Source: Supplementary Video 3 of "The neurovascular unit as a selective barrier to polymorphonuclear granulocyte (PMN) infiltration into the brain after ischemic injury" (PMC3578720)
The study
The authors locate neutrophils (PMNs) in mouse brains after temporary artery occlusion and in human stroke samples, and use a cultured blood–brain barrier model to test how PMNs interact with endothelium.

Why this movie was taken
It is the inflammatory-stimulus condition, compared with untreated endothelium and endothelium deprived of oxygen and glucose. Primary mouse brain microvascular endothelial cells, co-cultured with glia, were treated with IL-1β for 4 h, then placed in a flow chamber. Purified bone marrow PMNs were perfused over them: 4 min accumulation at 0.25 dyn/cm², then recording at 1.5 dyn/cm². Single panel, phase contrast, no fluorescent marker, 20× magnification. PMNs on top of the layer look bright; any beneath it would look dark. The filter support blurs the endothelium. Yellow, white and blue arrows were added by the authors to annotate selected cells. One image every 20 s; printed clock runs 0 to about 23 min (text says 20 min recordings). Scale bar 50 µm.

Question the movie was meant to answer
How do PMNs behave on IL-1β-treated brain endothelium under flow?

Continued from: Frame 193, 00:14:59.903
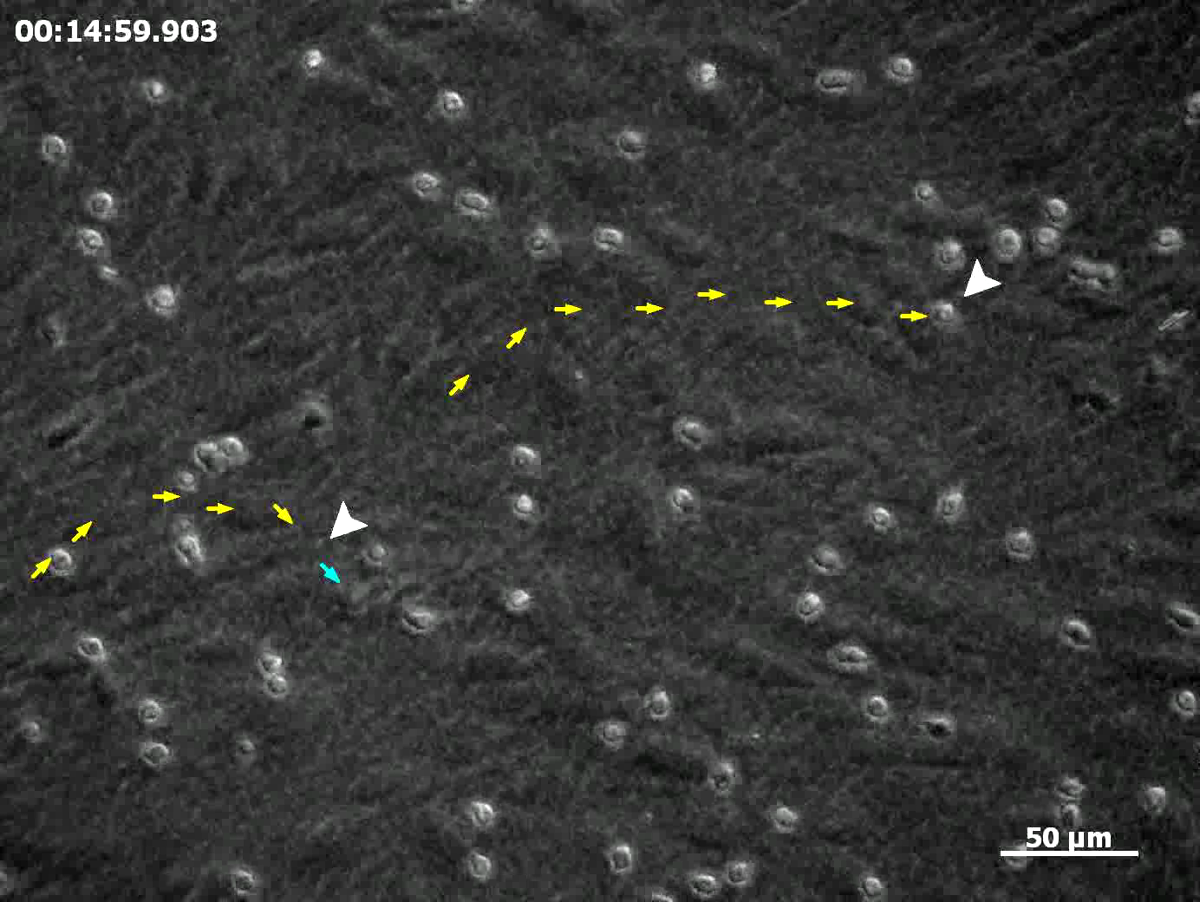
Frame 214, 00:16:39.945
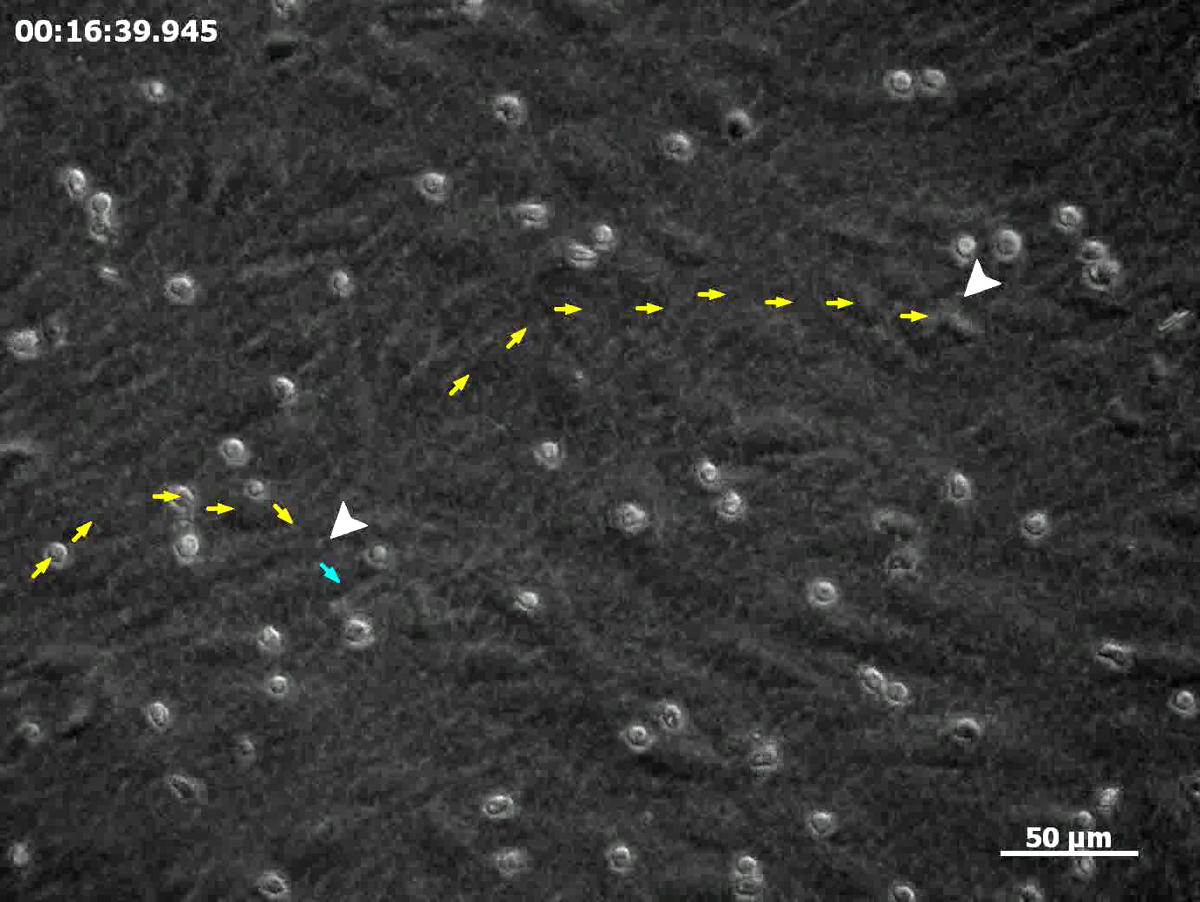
The central arrowed neutrophil has very probably completed its passage. Its luminal part, already compact at 15:00, shrinks in place to a dot by about 15:40 and leaves only a blurred, low-contrast body by 16:40. Gradual loss at a fixed spot fits a cell drawing its body through a narrow opening, and it argues against detachment, which should be abrupt. Blurred junctions hide whether it went between or through endothelial cells.

Three others follow a similar course. A stationary neutrophil in the downstream half shrinks from 15:20 and is a faint smear by 16:40. The upstream-top cell, bright and round at 15:00, loses its body by 15:40. In the lower upstream part a second neutrophil sinks from 15:20 to 16:20 within about 5 µm of where the first did, so the same spot may let cells through repeatedly. The body near the downstream edge crawls about 18 µm beneath the layer, while the one near the upstream edge continues against the flow.

A crawler reaching the downstream smear also turns dim, so flattening remains open for it. Most cells keep crawling luminally: one covers about 37 µm, while another near the edge trace moves roughly 22 µm against the flow, showing active motility.

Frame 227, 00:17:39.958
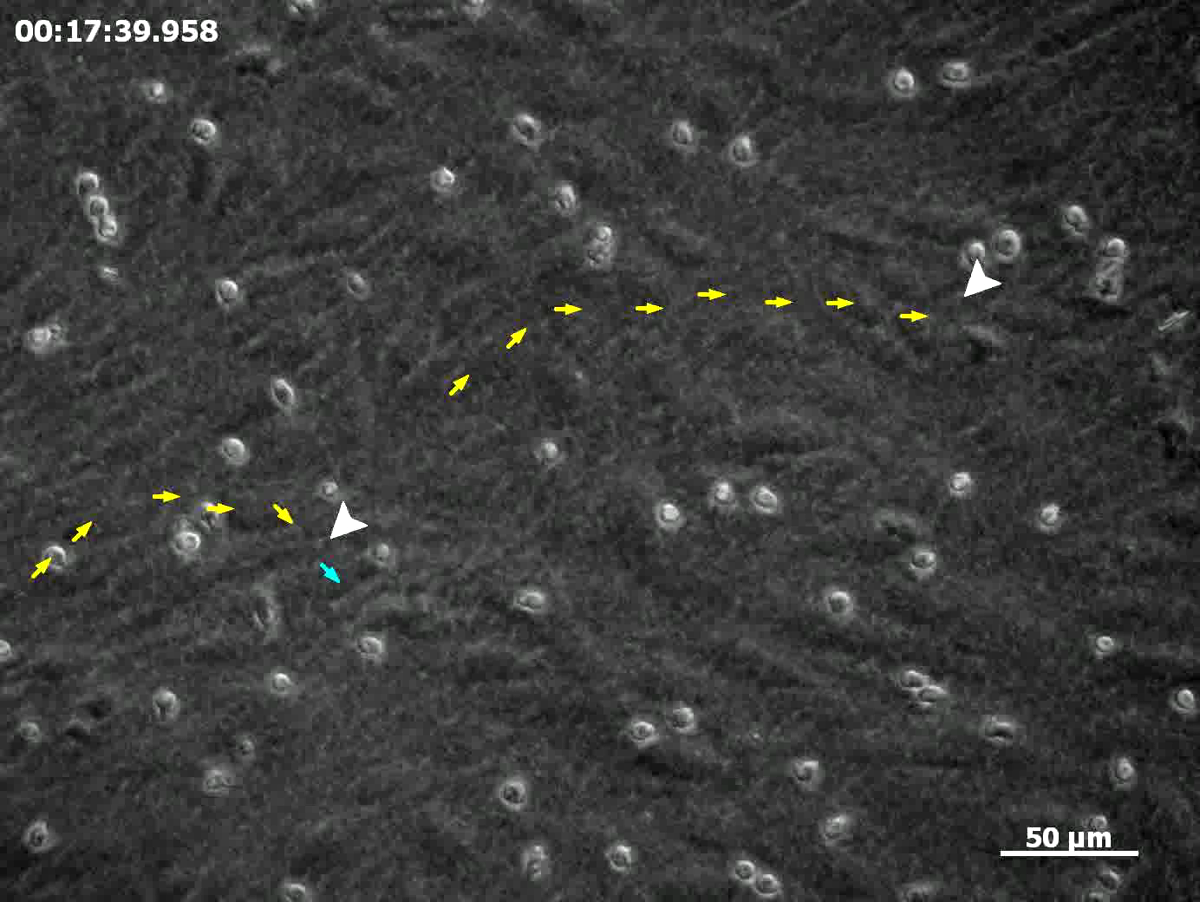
One crossing now looks more secure, while its neighbour was only flattened or probing. The stationary neutrophil in the downstream half remains a faint smear, now for at least 60 s, as expected if it has passed beneath the layer. The crawler that reached it merges with it into a dark, irregular shape at 17:00, separates by 17:20 and is bright by 17:40, so I withdraw it as a crossing candidate.

At the central arrowhead no bright body returns. The faint shape becomes a dark patch about 10–12 µm further downstream, which suggests that the arrowed cell is moving beneath the endothelium, probably still by actin-driven crawling.

Adhesion continues too: a bright neutrophil appears near the upstream top by 17:00 and stays, probably captured from flow and arrested. The bright cell beside the edge arrowhead is a crawler that came about 28 µm from upstream, not the edge cell returning. Two other dark crawlers brighten again, while one below the edge track dims only at the end.

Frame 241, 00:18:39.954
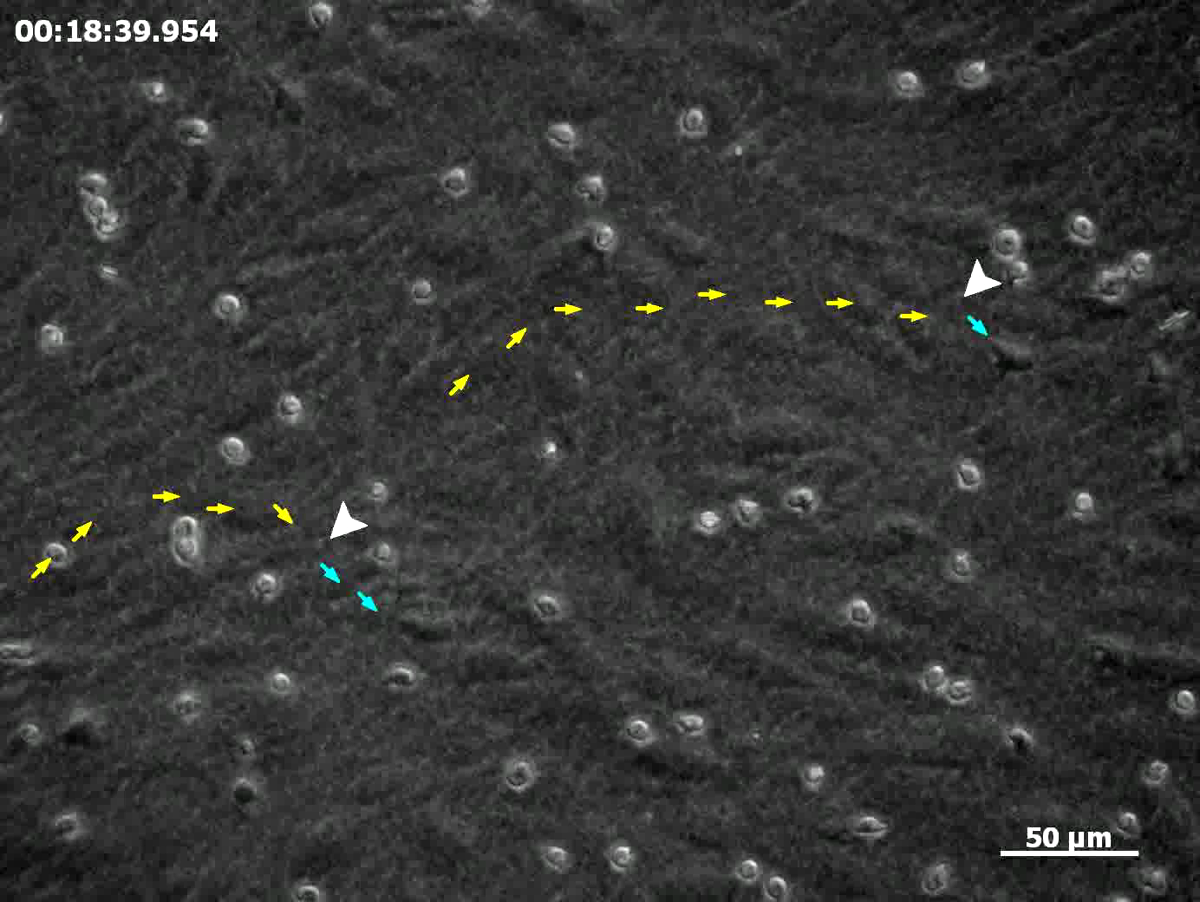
The central arrowed neutrophil is now crawling beneath the endothelium. Its dark body advances steadily downstream by about 12 µm this minute, sharpening and elongating, with no bright luminal part returning. Continued migration in the dark state is much better evidence of completed crossing than darkness alone. Sheltered from flow, it probably pulls itself along by actin-driven motility. On the edge trace, two elongated low-contrast bodies lie side by side, and the authors' arrows follow the one further downstream.

Another neutrophil, upstream of and above the central arrowhead, probably passes through: its bright body shrinks in place from 18:00 to a dot by 18:40. A small, already compact cell near the downstream edge turns into an irregular dark patch by 18:00 and stays so for 40 s, so it too may be crossing. Beside the first part of the central track, a touching pair shows only one bright cell from 18:00, with a dark patch next to it from 18:20, so one partner may have gone beneath.

The stationary smear in the downstream half barely moves, so crossing need not lead to prompt migration. The dim cell below the edge track brightens again, while many luminal crawlers advance 10–17 µm.

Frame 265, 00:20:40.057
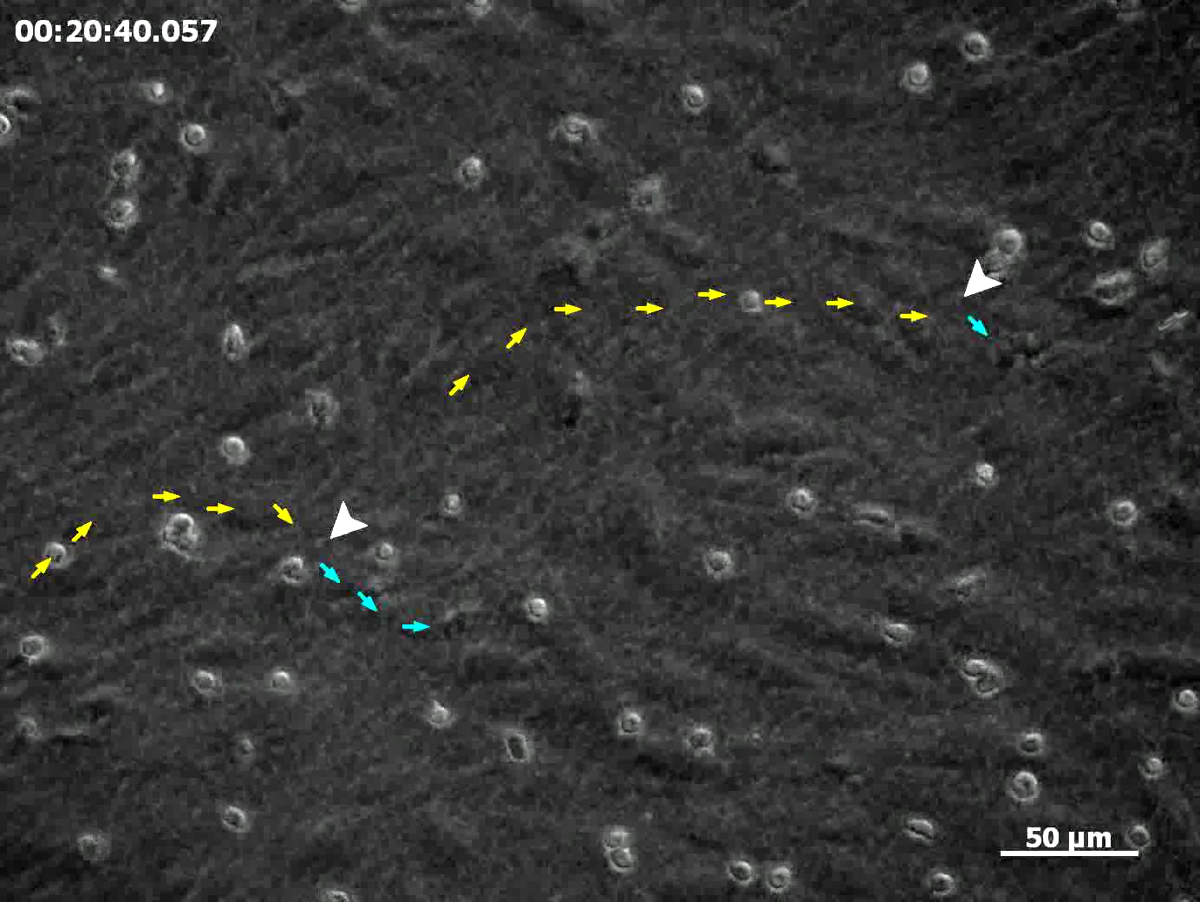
Crossing now adds up: several neutrophils lose their luminal bodies and leave dark bodies that persist or migrate. A bright cell in the lower downstream half shrinks to a dot by 19:20, and an irregular dark patch remains through 20:40. The dot cell above the central arrowhead becomes a lasting dark patch. A compact cell between the arrowed tracks is replaced by a dark body displaced roughly 15 µm, mostly across the flow, which suggests active subendothelial crawling, not drag. Beside the first part of the central track, the remaining bright partner of the pair shrinks at the same spot by 19:40, and two dark bodies lie there by 20:00.

Beneath the layer cells also steer apart: the two bodies on the edge trace separate, one moving back upstream and the other downstream ahead of the authors' arrows. The central body advances about 7 µm by 19:40, then spreads. Another downstream cell has been dim and elongated since 19:20, so it could be crossing or flattened, while a dark neighbour brightens.

Luminal adhesion stays mixed: many cells crawl, but one moves along the central track at about 0.7–1.4 µm/s, probably slipping or rolling, and another rolls at about 2–3 µm/s.

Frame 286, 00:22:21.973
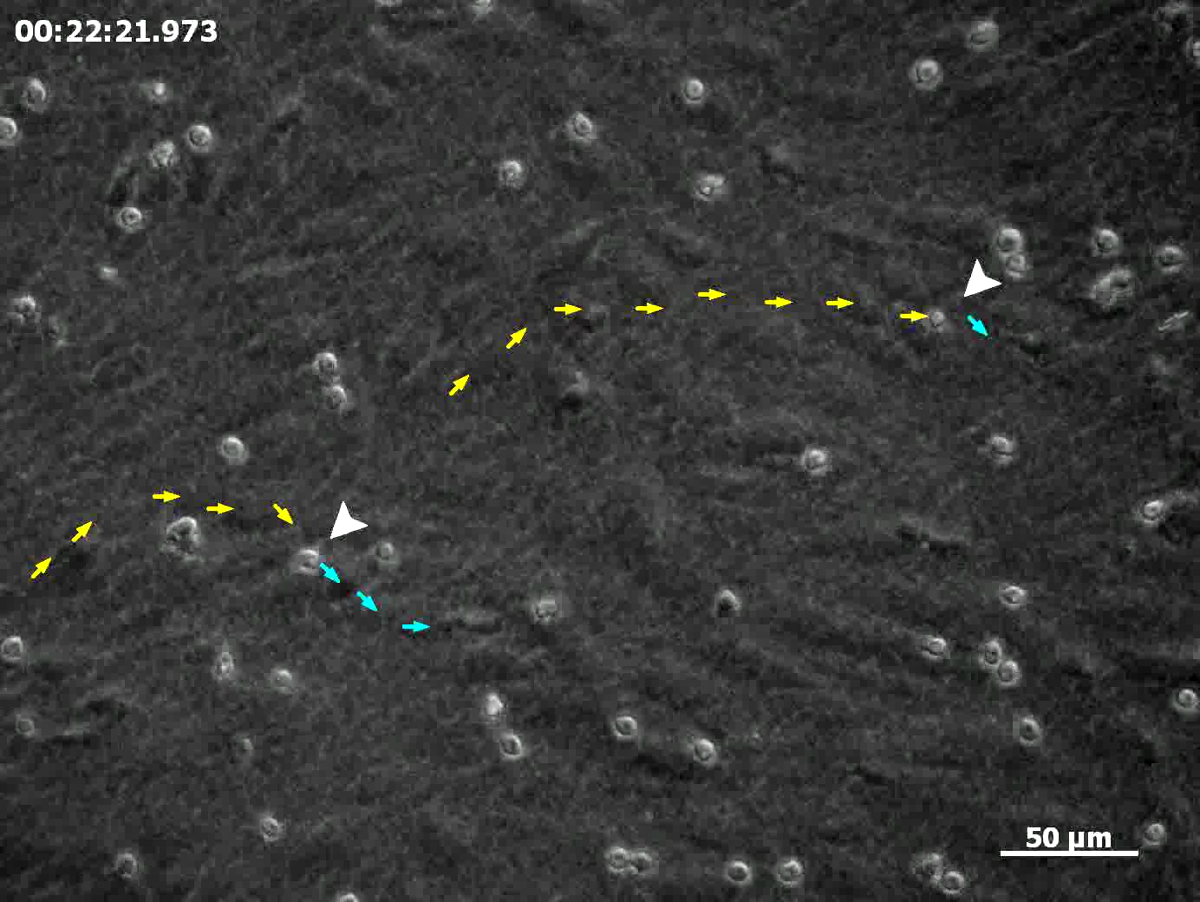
Crossing continues. A neutrophil near the start of the edge track shrinks in place to a dot by about 21:40, then is replaced by a dark patch about 7 µm downstream, as expected if it has drawn its body through the endothelium. A cell near the lower downstream edge does the same by 22:20, and near the upstream top a dark body appears between two bright crawlers by 21:40.

The dim, elongated downstream cell I left undecided rounds up and brightens by 21:00, so it was only flattened. A different crawler, elongated by 20:40 just upstream of the older smear in the downstream half, loses its bright outline by 21:20 and joins the smear in one long dark shape, so a second neutrophil has probably gone under close to the first. The two bodies on the edge trace persist, the downstream one elongated beyond the last arrow.

Luminal bonds still vary. The cell slipping along the central track slows from about 1.4 to 0.5 µm/s or less, probably as integrin bonds strengthen. The lower downstream roller makes one more step of roughly 34 µm and is gone, while a crawler slips about 21 µm and stops against a neighbour. Most others remain luminal, crawling or stationary.

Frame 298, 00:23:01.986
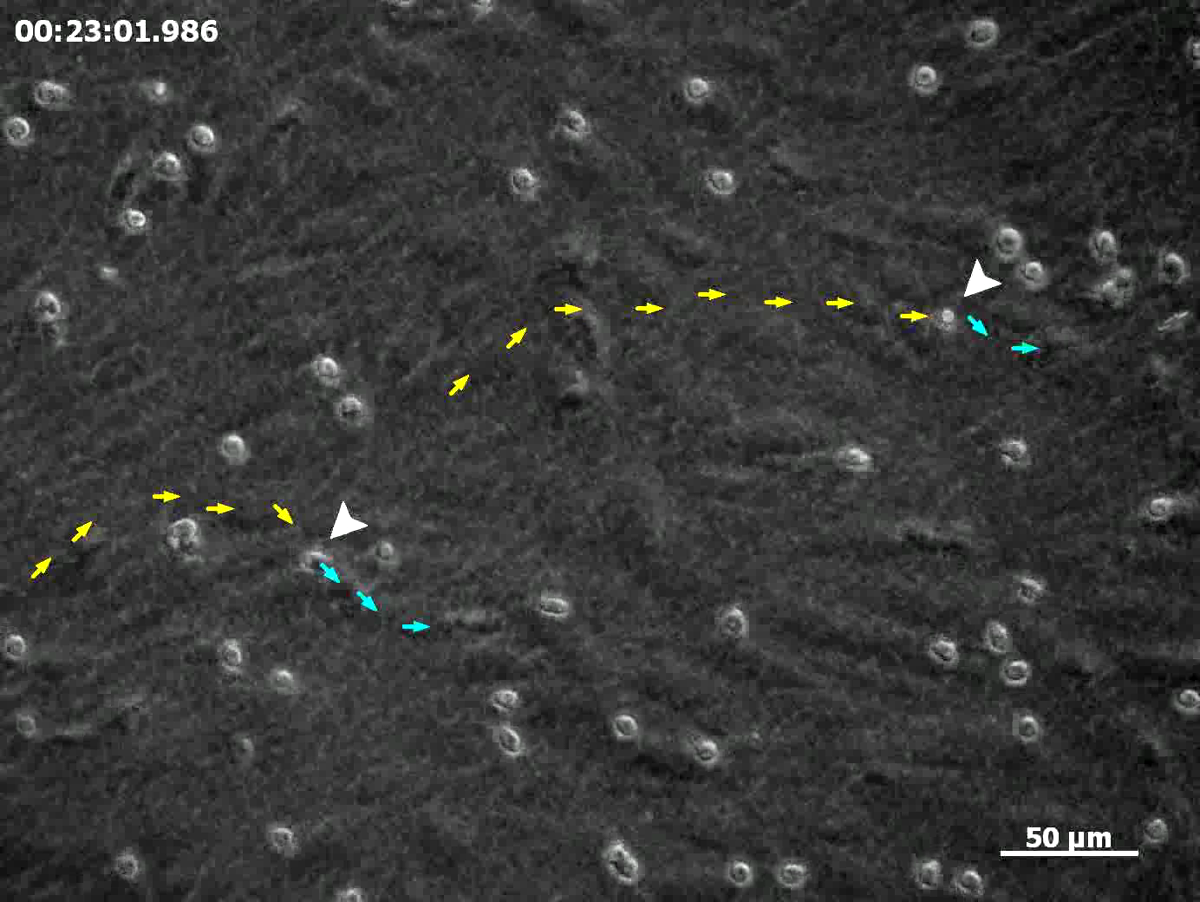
Neutrophils on the inflamed endothelium remain divided between luminal crawling, stationary adhesion and, for a minority, a place beneath the layer. The cell that had been slipping along the central track now moves only about 3–4 µm in 40 s, so its weak bonds have probably given way to firm, integrin-type adhesion. Another crawler elongates and covers about 14 µm, while two luminal pairs separate as one partner moves on. No roller is clear.

About 17 low-contrast dark bodies now lie in the field, against roughly 60 bright cells on top. The central cell's body is drawn out and edges further downstream along the route the authors mark, while the long shape in the downstream half hardly shifts, so movement beneath the layer is uneven. The bright crawler beside the edge arrowhead shrinks and dims only at the end, so crossing and flattening are both open; a dark-centred downstream neighbour brightens, showing again that darkening can reverse.

Overall, IL-1β-treated endothelium holds most neutrophils against flow and lets some very probably cross, after about 170 µm of luminal crawling in the central arrowed cell's case. Which molecules are responsible this movie cannot show.

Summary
Inflamed brain endothelium captures neutrophils, lets them crawl and very probably lets about a fifth pass. About 80 bright cells lay mostly on the luminal surface from 0:00 until about 13:00. Many crawled, with a typical speed near 5 µm/min early, 9 µm/min at 7–13 min and 3–4 µm/min late, biased downstream but sometimes across or against flow, so actively motile; others stayed fixed. A few rolled or slipped at about 0.5–4.5 µm/s (4:00, 4:40–6:00, 9:20–11:20), so adhesion ranged from brief to firm and could reverse. Lasting loss of bright bodies began at about 12:00–12:40, at the edge arrowhead and lower upstream. The central arrowed neutrophil crawled about 170 µm net, stopped by 14:00, lost its luminal body by 16:40 and then migrated as a dark body (17:40–18:40). By 23:02 about 17 dark bodies lay beneath roughly 60 bright cells. In other systems selectins support rolling, and β2 integrins with ICAM-1 support arrest and crawling; this movie labels none of them.

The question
On IL-1β-treated endothelium under flow, most PMNs adhere firmly and crawl or stay put, a few roll or detach, and a minority crosses. Evidence for crossing is loss of the bright body in place followed by a persisting, often migrating dark body: the central cell (15:00–18:40), two of three cells at the edge arrowhead (12:20–13:40, then separating), and one body moving against flow (14:20–15:00). The edge bodies cannot be assigned to individual cells, and blurred junctions hide the route between or through endothelial cells. In the companion movies, untreated endothelium falls from about 90 bright cells to 30 with at most one such body, by detachment; oxygen–glucose-deprived endothelium falls from about 100 to 60 with only a few, late. IL-1β thus goes with firmer holding and more crossing, though one movie per condition cannot prove it.

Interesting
1. Darkening is reversible and does not predict immediate crossing. Many cells darken and brighten before 12:00, when no lasting dark body has appeared. At least three cells that later crossed darkened, became bright and compact, then sank (central 13:20–16:40; upstream top 12:20–15:40; above the central arrowhead 16:20–19:00). Probing or flattening could precede it. Confocal imaging of labelled neutrophils and junctions would show depth.

2. Crossing sites seem to be reused. Second neutrophils sank within about 5–10 µm of an earlier one in the lower upstream part (12:00, 16:00), beside the central track (18:00, 19:40) and in the downstream half (16:40, 21:20). Elsewhere, endothelial "hotspots" with high ICAM-1 (PMC9827561) or junctional protrusions (PMC8437435) favour crossing, and earlier neutrophils prime sites for later ones (PMC10407253). Confidence is moderate; touching cells could simply arrive together. Mapping crossings against randomized positions, with VE-cadherin and ICAM-1 labelled, would test it.

3. Loosely held neutrophils sometimes stop against adherent ones (11:20, 13:40), though one roller brushed two neighbours without stopping (5:40–6:00). Arrested cells might help capture others; obstruction is possible. Blocking L-selectin or PSGL-1, with inert beads as obstacles for comparison, would separate these.

